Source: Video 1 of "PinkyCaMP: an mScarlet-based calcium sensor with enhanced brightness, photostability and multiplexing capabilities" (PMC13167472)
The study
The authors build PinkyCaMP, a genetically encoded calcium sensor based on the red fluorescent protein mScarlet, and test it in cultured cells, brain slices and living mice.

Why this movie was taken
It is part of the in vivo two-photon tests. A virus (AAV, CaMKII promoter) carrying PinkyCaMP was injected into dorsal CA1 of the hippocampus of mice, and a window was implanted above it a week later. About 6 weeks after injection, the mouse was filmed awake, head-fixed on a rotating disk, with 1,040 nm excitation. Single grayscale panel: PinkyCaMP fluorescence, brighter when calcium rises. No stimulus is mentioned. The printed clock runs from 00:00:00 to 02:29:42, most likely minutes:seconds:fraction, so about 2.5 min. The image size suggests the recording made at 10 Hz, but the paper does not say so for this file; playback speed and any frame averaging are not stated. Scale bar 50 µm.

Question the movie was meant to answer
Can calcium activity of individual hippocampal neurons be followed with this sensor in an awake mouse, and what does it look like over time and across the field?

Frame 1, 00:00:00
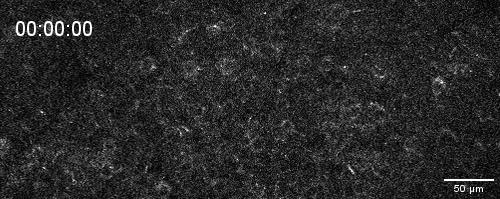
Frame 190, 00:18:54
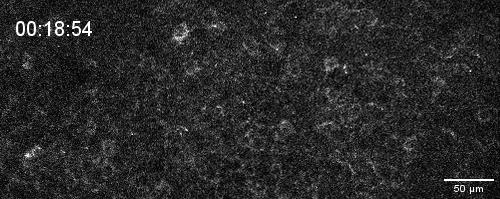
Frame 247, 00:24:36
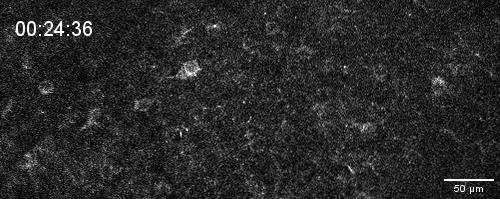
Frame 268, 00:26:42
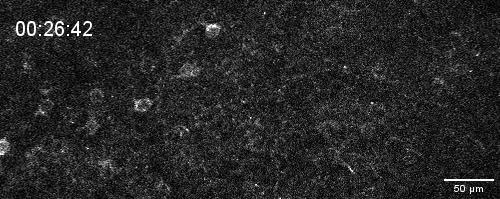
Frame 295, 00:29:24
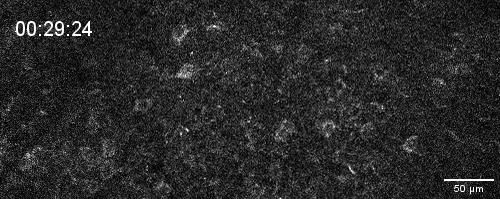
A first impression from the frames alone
CA1 seems to switch between two activity states with partly different cells, in step with slight tissue jitter. Seen: activity across many cells starts near 10 s and 62 s and recurs in waves near 90, 99, 126 and 143 s, often as jitter begins. It collapses to about one clearly active cell in 46 from about 36 to 61 s, and falls again near 87, 110 and 149 s, when the tissue is steady. From the earlier analysis: 19 of 46 cells are more active with jitter and six are more active without it, against about two of each expected by chance. Established: brain motion in head-fixed mice is tied to locomotion onset (PMC5327464), and hippocampal network state differs between movement and rest. Inference: jitter is a hidden record of behaviour, and movement recruits one set of pyramidal cells while stillness releases a smaller set that fires briefly. Cells changing in opposite directions against a fixed background argue against a simple focus artefact, but opposite z gradients could imitate this.

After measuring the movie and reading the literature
Memory-area cells brighten when the brain image jitters
In one awake mouse, about half of 82 hippocampal cells and the tissue around them brighten when the brain image jitters, possibly because the animal moves or is aroused (not recorded), but a second set of cells that prefers stillness could not be shown.

What is missing comes first: behaviour was not supplied and there is no calcium-independent channel, so movement as the cause, and the absence of any z shift, are untested.

What is seen is that CA1 activity rises together with tissue jitter. The movie is already registered, but the image still warps within frames. Measured from pixels outside active cells, this warping occurs in nine bouts, with a long calm from 31.5 to 61.5 s. Soma-free background follows it (r = 0.69, reached by 0 of 460 circular shifts). The fraction of active cells rises at 7 of 9 bout onsets and does not change at the other two; brief activity before 9 s comes with little jitter. Depending on neuropil subtraction, 37 to 47 of 82 ROIs follow jitter, and ROI preferences agree between movie halves. Much of this is shared with neuropil: 12 of 82 remain after background regression.

The second half of the claim, a different set released by stillness, is not shown. Negative ROIs number 2 of 82 on raw fluorescence and 11 of 82 after full neuropil subtraction. The counts at scale 0.7 and 1.0 exceed the null, as do 8 of 85 in MOESM8; those at 0 and 0.5, after background regression and by events (4 of 56) do not. Neuropil rises in bouts, so subtracting it can push silent cells below zero. ROI 8, with 7 of 7 events in calm, is the best single candidate.

Focus is the main rival. Static structure is close between states (0.977 noise-corrected), but calm and jitter frames match slightly less well (0.958-0.962) than early and late frames of one state (0.973-0.974). Puncta dim slightly while the background brightens. I read this as blur plus calcium, but a small z shift fits too.

The coupling is found in 2 of 2 other head-fixed movies, weakly for the red channel of MOESM8 (r = 0.33, p = 0.047). The authors plot long shared interneuron phases in Extended Data Fig. 7 without naming behaviour.

The likely explanation is ordinary: spontaneous movement or arousal raises CA1 activity. PMC5327464 describes such bouts in head-fixed mice. PMC13400744 found 81 of 166 CA1 place cells raised in the movement-linked state and four lowered, near the balance here. What is left is practical: in this movie residual jitter may serve as a rough behaviour record, and neuropil subtraction changes how many cells appear to prefer rest.

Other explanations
1. z or focus change as main cause of the brightening: about 15%. For: structure is slightly different between states; puncta dimming fits a plane change as well as blur; no reference channel. Against: noise-corrected structural correlation 0.977, staggered transients, neuropil and somata rise for seconds, unlike the one-frame excursion at frame 736. Not excluded as a contributor.
2. Two cell sets, movement and stillness: about 8%. For: negative ROIs 7 and 11 of 82 at neuropil scale 0.7 and 1.0, above the null; 8 of 85 against a null 95th of 6 in MOESM8; ROI 8 has 7 of 7 events in calm; 3 to 13 ROIs negative in both halves, growing with neuropil scale. Against: 2 of 82 on raw F, 5 at scale 0.5, 3 with background regressed, 4 of 56 by events, all within null. Neuropil rises in bouts, so subtracting it can create negative signs (inference).
3. Bright cells biasing the jitter estimate: below 5%. Coupling holds with soma discs excluded; top-border filling, an independent trace of applied shift, correlates 0.51 with jitter, interpolation noise only 0.26.
4. Post-movement bursts: not supported. 0.88 events/min/cell at 0-4 s after bouts versus 0.67 later, both below the shift-null bounds of 1.07 and 1.31.
5. Colour bleed-through could inflate the red repeat in MOESM8 and MOESM7; it does not apply to the single-channel main movie. Not separated here.

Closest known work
Nearest opened: PMC13400744. CA1 place cells in immobile head-fixed mice; whisker-pad movement marks an active state with more theta and about 70% fewer ripples; 81 of 166 cells positively modulated, 85 not, only 4 of these negative. Same: about half rise with a movement sign, few fall. Differs: electrophysiology, measured behaviour. What is left as new here: only that residual jitter in this unannotated movie goes with the same kind of modulation.
PMC5327464 (opened): two-photon CA1 imaging with measured spontaneous running and rest, theta in running and ripples in rest, brain motion up to about 1.8 µm. Differs: no inference of state from jitter in the passages read.
PMC6428725 (opened): state-dependent calcium in CA1 interneuron dendrites; other cell type.
PMC7318612 (abstract only): z-motion artefacts in behaving mice, the main rival.
PMC6989659 (abstract only): positive and negative speed modulation in rat hippocampus.

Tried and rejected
Whole-frame displacement (useless after registration). Interpolation-noise fingerprint (weak, r = 0.21 with background). Border filling (only the top edge useful). The negative set at full neuropil subtraction (11 of 82) did not survive raw F, background regression or event counts. Green-channel negatives in pyramidal ROIs of MOESM8 (45 of 85 after neuropil subtraction) were not used, since these ROIs sit in bright interneuron neuropil there. Post-movement bursts not supported. Limits: every third frame; ROIs chosen by activity, some being small processes or overlapping; 8-bit display-scaled data, so no true dF/F; nine bouts, one mouse.

